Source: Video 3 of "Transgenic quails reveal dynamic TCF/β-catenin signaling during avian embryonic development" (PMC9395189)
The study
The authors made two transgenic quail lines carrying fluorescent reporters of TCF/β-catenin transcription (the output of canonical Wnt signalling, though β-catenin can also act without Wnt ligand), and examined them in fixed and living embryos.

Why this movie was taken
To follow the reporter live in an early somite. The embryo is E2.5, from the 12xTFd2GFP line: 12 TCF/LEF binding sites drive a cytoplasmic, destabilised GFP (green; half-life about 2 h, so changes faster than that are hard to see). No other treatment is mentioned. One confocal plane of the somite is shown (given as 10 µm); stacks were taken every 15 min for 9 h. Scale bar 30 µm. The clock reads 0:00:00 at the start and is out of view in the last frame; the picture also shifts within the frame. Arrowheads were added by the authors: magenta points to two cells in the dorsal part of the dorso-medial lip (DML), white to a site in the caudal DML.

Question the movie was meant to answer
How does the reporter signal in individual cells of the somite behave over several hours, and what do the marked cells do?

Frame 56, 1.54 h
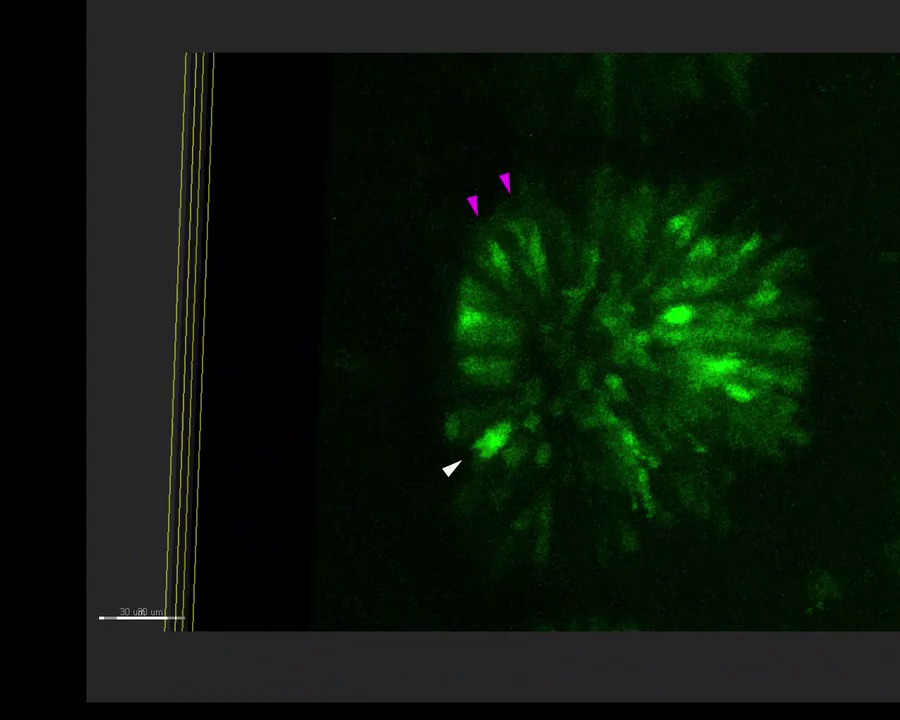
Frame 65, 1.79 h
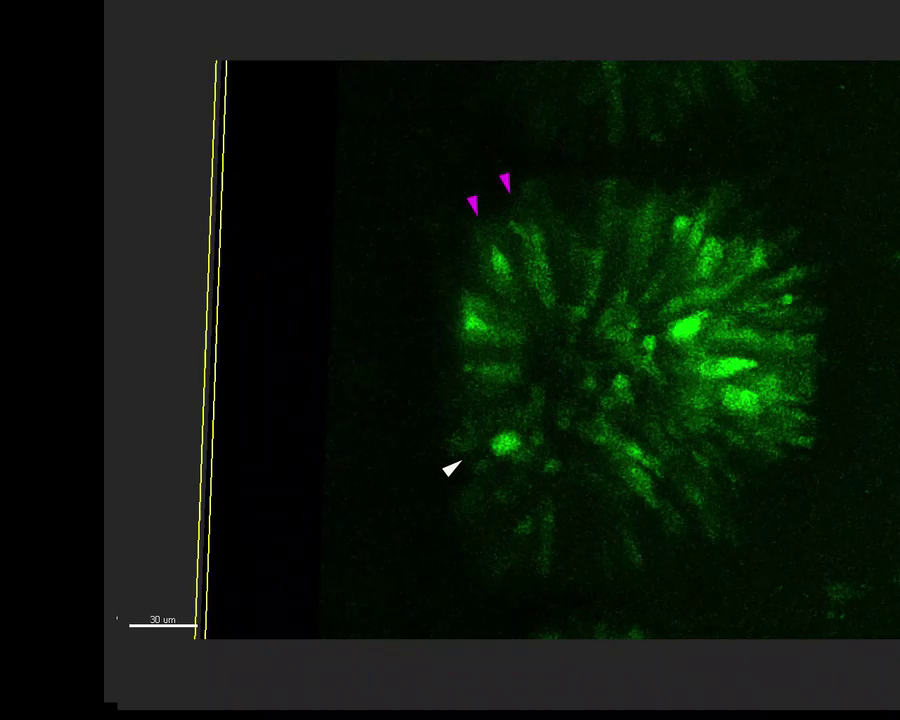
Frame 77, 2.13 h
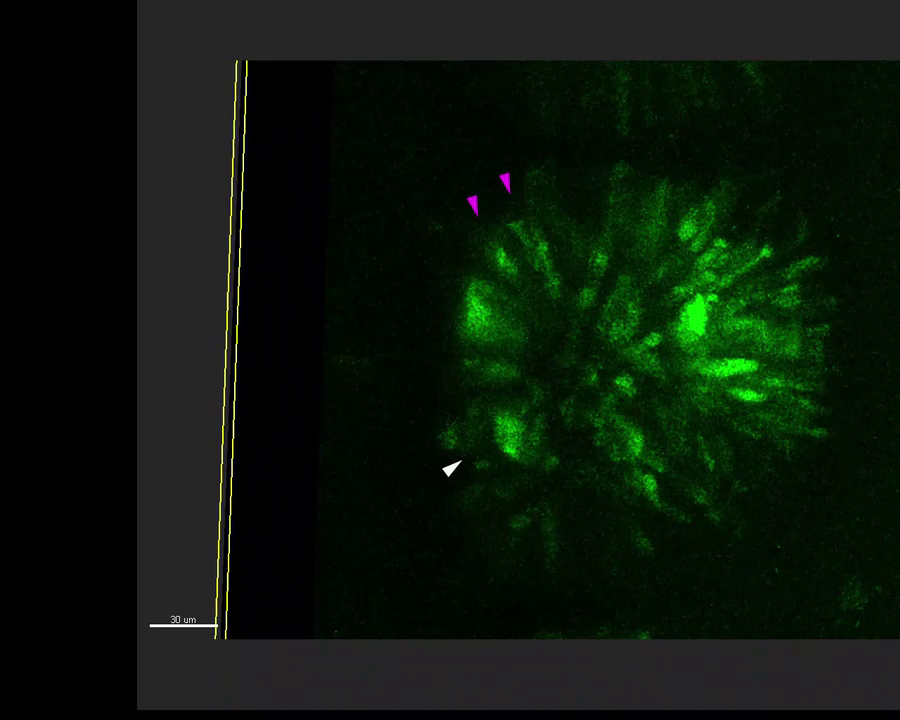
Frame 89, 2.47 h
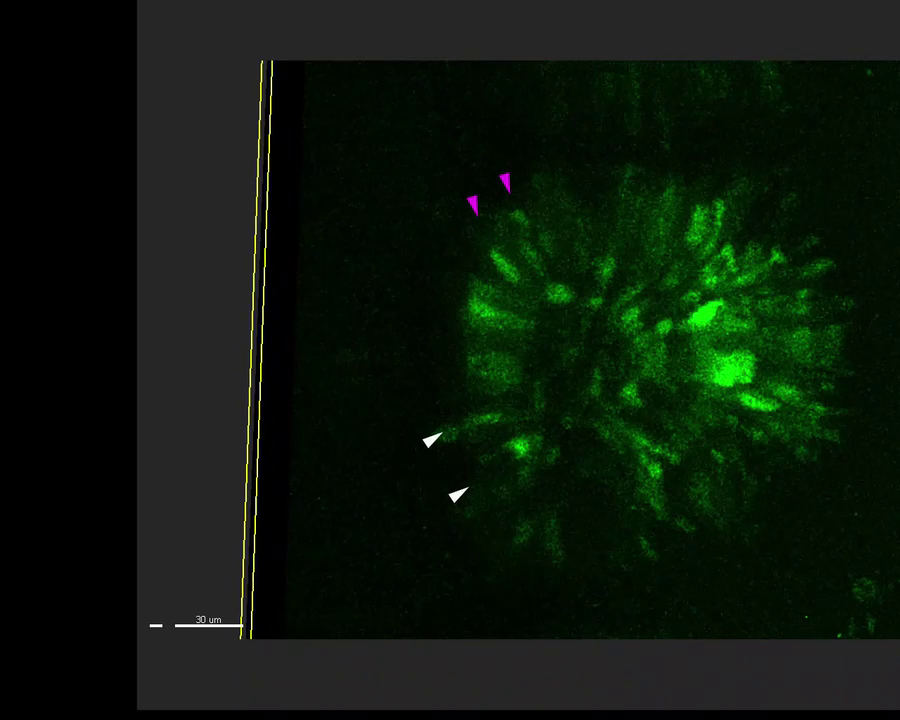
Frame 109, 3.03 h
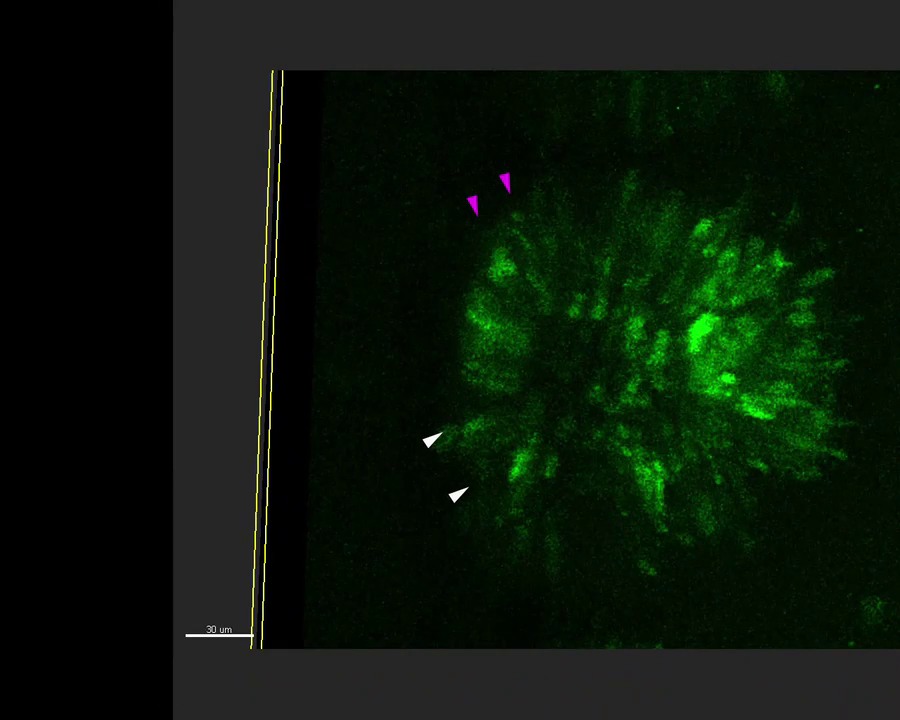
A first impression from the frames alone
Very bright cell dims before an apparent division, splits into two dim bodies, and both brighten again within about 1.3 h. Seen: the brightest caudal DML body (up to 1.26 h) rounds, dims and moves inward by 1.79 h. It swells by about 2.05-2.13 h and is replaced by two dimmer bodies at 2.30 h. Both bodies are brighter and more compact by 3.59 h. Known: GFP in a dividing cell is shared between daughters, and a GFP with a half-life near 2 h cannot fall sharply in 15 min by shutdown alone. Inference: the pathway may be interrupted around mitosis and resume in both daughters, so TCF/β-catenin competence is inherited and not only leftover GFP. Renewed brightness after the split is hard to explain by inheritance alone. Alternatives are two overlapping cells separating, or changing amounts of each cell in the single plane.

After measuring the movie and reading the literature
Bright somite cell divides; both daughters stay lit
In one quail somite, one brightly glowing cell appears to divide into two dimmer cells, and both (2 of 2) later glow more than leftover reporter protein should; the authors already point out the division, and the single optical slice cannot show whether the pathway paused and restarted.

What cannot be tested comes first. The released movie is one optical plane without a nuclear or constitutive label, so total GFP per cell and new transcription are out of reach. A pause and restart of the pathway at mitosis is therefore unproven. Everything below rests on one apparent division, two daughters, one somite.

Seen: a strongly reporter-positive cell in the caudal dorso-medial lip rounds and moves inward by 2.00 h, enlarges at 2.25 h and is two bodies at 2.50 h, timed by counting the 37 held images as 15-min stacks. Its in-plane signal before the split (88) is close to that of the pair (34 + 43), as when cytoplasmic GFP is shared out. The paper's legend already calls this a cell division.

The dimming before division is weak evidence for a shutdown. The mother is clipped at display maximum at first, and its signal rises from 64 to 88 in the last 15 min before splitting, which points to changing shape or position in the slice.

After the split, the summed signal stays near 50 until 3.50 h and reaches 113 at 4.00 h. From 3.00 h both sisters gain more than 95% of other tracked bodies; measured from 2.50 h they do not. The sums at 2.75-3.50 h lie at or below what decay alone predicts, which would fit a pause. But D1 is then a thin streak that may lie partly outside the plane. The body taken as D2 later falls to 15 and jumps from 22 to 71 in one step with no visible division. Among 1,656 one-step links of other bodies, 27% by disc and 38% by sum drop faster than a 2 h half-life permits. Linking errors contribute, but brightness here is clearly a poor measure of GFP amount over single steps.

The longer trend is firmer. At 21 of 21 time points from 4.00 to 9.00 h both bodies exceed the no-production curve, by 1.3- to 15-fold by sum, and maturation of old GFP cannot cause a rise. If the bodies are the same cells throughout, 2 of 2 daughters kept making reporter. Lasting mRNA or uninterrupted activity would explain that as well as restarted transcription.

Mouse TCF/Lef reporter cells have been tracked through division with a stable reporter, and mitotic loss and return of transcription is general knowledge. The figures viewed do not plot this event, and the other live movie cannot test it. What remains new is small: one measured pair of daughters.

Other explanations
1. Two overlapping cells separating, no division (about 10%). For: no nuclear label; 15-min sampling; lateral bright bodies merge and change shape. Against: compact rounding, enlargement, near-conserved sum, authors' label.
2. Re-brightening mainly a single-plane or shape effect (about 55%). For: D1 is a thin streak while dim and compact when bright; most of the rise is one step; later D2 jump of 22 to 71 in one step; 27-38% of one-step links of other bodies fall faster than GFP decay allows (linking errors contribute). Against: both sisters rise together, above the 95th percentile from 3.00 h, and stay above the decay curve for 5 h.
3. Somite-wide brightness or plane shift (about 10%). For: dorsal signal dips 45 to 29 and recovers to 39. Against: correlation with the local sum only -0.12 to 0.10.
4. Delayed maturation of old GFP alone (under 5%): model never rises above the start.
5. Pause and restart around mitosis in both sisters (about 20%): consistent, unproven.

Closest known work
Nearest: PMC9395189 (opened), same movie and same division. Left as new: only the measured daughter signal (2 of 2 above the no-production curve from 4 h), from one event.
PMC4917337, Sieiro 2016 (passages opened): same 12Tf-d2EGFP reporter in chick DML; weak and strong cells reflect real activity differences; returned passages do not follow cells through division.
PMC3017038, Ferrer-Vaquer 2010 (passages opened): mouse TCF/Lef:H2B-GFP; reporter-positive cells tracked live through division with daughters identified; stable nuclear reporter, so unsuited to show a dip.
PMC6107556 (passages opened): live chick somites, divisions scored as rounded cells, splitting about 25 min; no Wnt reporter.
PMC8516288 (passages opened): global fall of transcription in mitosis and reactivation at exit in human cells; not this pathway.
PMC3966816 (passages opened): DML time-lapse, no division-linked reporter result in returned passages.
PMC4874687 (abstract only): Cyclin Y family enhances Wnt/β-catenin signalling in mitosis, against assuming upstream signalling stops.

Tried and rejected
Somite-wide brightness as cause: poor correlation. Local sum within 60 px as a conserved total: contaminated by neighbours, 251 to 326 in one step. Sisters versus other tracks: depends on starting point, and long tracks favour stable bodies. GFP maturation alone: cannot give a rise. Sister inequality as asymmetric fate: D2 is about twice D1 at 4-6 h by sum, but drops below D1 at 8.0-8.5 h and rebounds. Second division among lateral bright bodies: none clear by eye. One-step noise test on 1,656 links: went against reading single-plane brightness as GFP amount.

